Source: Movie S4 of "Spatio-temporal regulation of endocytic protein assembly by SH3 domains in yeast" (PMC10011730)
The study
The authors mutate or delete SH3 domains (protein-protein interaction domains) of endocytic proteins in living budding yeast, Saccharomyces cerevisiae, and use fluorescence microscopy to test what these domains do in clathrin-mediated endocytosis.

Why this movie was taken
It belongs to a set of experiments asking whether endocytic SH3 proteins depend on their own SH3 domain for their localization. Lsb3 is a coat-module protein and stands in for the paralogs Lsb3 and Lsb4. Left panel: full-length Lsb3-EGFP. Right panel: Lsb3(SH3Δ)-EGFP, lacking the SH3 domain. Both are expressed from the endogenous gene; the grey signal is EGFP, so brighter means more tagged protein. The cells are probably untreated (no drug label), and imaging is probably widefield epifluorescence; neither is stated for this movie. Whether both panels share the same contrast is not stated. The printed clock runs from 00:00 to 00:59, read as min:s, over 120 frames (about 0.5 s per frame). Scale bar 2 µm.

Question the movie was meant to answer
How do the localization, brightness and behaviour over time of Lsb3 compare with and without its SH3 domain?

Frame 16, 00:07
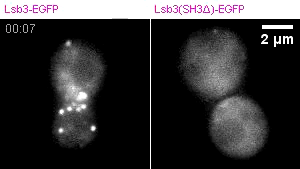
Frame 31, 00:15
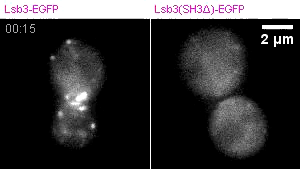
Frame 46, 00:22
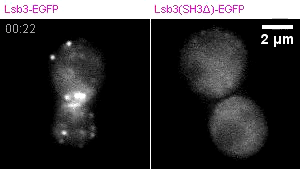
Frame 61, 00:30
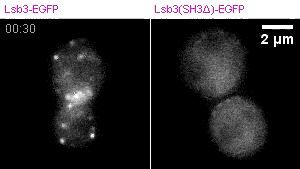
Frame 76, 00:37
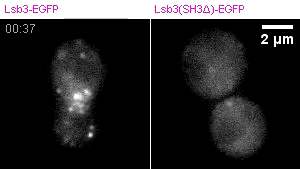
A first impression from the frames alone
Residual SH3-independent specks recur at a few places, mostly next to the shared border. Seen: the smaller cell shows faint specks near the border around 00:07–00:10 (an early episode the notes missed), 00:36–00:37, 00:47, 00:52 and 00:54–00:59. They fall in about two places that agree to a few tenths of a µm. Larger-cell specks also occur near the border around 00:23–00:28 and 00:45–00:51. Noise or camera artefact should not prefer a cell region or return to it. Known: full-length endocytic proteins concentrate at polarised regions. Inference: truncated Lsb3 still weakly reads real, polarised endocytic sites, through its N-terminal region or the paralog Lsb4. The SH3 domain would then set how much Lsb3 is recruited, while something else contributes to where.

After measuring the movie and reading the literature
Lsb3 without SH3 still forms faint patches
A yeast endocytic protein that has lost its SH3 domain still gathers in faint, short-lived spots in both cells of one filmed pair, favouring the shared border in only one of them, and the authors had already reported that weak patches remain.

Lsb3 normally gathers in bright cortical patches at endocytic sites. The first reader saw faint specks of the SH3-less protein, mostly at the border between two cells and returning to about two places, and inferred weak SH3-independent recruitment.

What could not be tested comes first. Nothing in the movie marks endocytic sites, although the strain carries Abp1-mCherry. There is no untagged cell, no lsb4 mutant and only one pair of cells.

The specks themselves are real. After correcting drift and bleaching, 46 peaks exceed z=7, against 4 in the sign-inverted movie, and the strongest reaches 19.3 against 8.7. They occur in 2 of 2 cells, are about as wide as full-length patches, last several seconds and mostly stay in place. Weak tracks are less secure: scrambled movies gave up to 4 positive and 21 inverted tracks.

The location claim fails in part. In the smaller cell 13 of 17 strong tracks face the neighbour. In the larger cell only 5 of 15 do, and 7 of 15 sit at the opposite pole. An earlier crop of mine had removed that pole, so earlier counts for that cell are withdrawn. The smaller cell's weaker tracks cannot support the bias either, because 11 of 13 inverted tracks cluster there too. Returning to fixed places is also unsupported: 5 close recurrences against 5.07 expected by chance in the border arc.

The best explanation remains weak recruitment of truncated Lsb3 to ordinary endocytic sites. Specks at the neck and at a pole fit that; a special attraction to the border is not needed. Similar track durations in the two panels, median 6.5 s each, fit as well, but detection limits both. That the N-terminal part is responsible is the authors' inference, and a route through the intact paralog is open. The division of labour between amount and place is not tested.

The source paper already reports the result. SH3 deletion strongly reduced patch intensity without abolishing patches, dynamics were similar in Movie S4, patches persisted in latrunculin, and two recruitment mechanisms are proposed. Fig. 5A shows the mutant's specks at the border and at the opposite pole. Supplementary Figures S1 and S2 concern other proteins. The nearest other paper opened, PMC4552428, found complete loss of localization for Ysc84 (Lsb4) without SH3; paralog or sensitivity may explain the difference.

What is left is a position bias in one cell of two, too little to count as new.

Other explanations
(a) Noise, compression or camera artefact as the sole cause: under 3%. FOR: weak inverted tracks exist and cluster at the same border; scrambles can yield up to 21 inverted tracks. AGAINST: 46 against 4 peaks at z>7, top z 19.3 against 8.7, patch-like size, multi-second duration.
(b) Moving cytoplasm, vacuole edges, vesicles or autofluorescent granules: ~10%. FOR: some weak tracks deep in the cell, one sideways streak, no untagged control. AGAINST: the strongest specks are small, mostly peripheral, and rise and fall with little net movement.
(c) Recruitment through intact Lsb4 or another partner rather than directly by the N-terminal part: a version of the best explanation, not separable here. FOR: no lsb4 deletion in the listed genotype. AGAINST: no direct evidence either way.

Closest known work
PMC10011730 (opened, the source): same protein, mutant and movie, same conclusion and the same proposed N-terminal route. Left over: only a per-cell description of where specks occur.
PMC4552428 (opened): Ysc84 (Lsb4) lacking SH3, expressed in cells lacking YSC84, lost localization completely, while actin- or lipid-binding mutants still localized. Differs in paralog and reports no residual patches; faint ones might have been missed (inference).
PMC5559269 (abstract only, not opened): multivalent SH3-PRM interactions concentrate nucleation-promoting factors; not about Lsb3 localization.

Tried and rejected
Border preference as a property of the pair: fails in the larger cell once its far pole is included. Earlier position counts in checks for that cell are superseded, because their crop missed the far pole. Fixed hotspots: at chance. Low-threshold border test: inverted tracks cluster too. Same border test in the full-length panel: not interpretable, because segmentation merged the two cell bodies; the detector did find its visible patches (143 peaks at z>7), but also 53 inverted ones, since bright patches bias the baseline. Lifetime comparison: compatibility only. Intensity ratio between panels: not measured as a result, because contrast matching is unstated and full-length patches saturate. Movies S1-S3: no Lsb3.

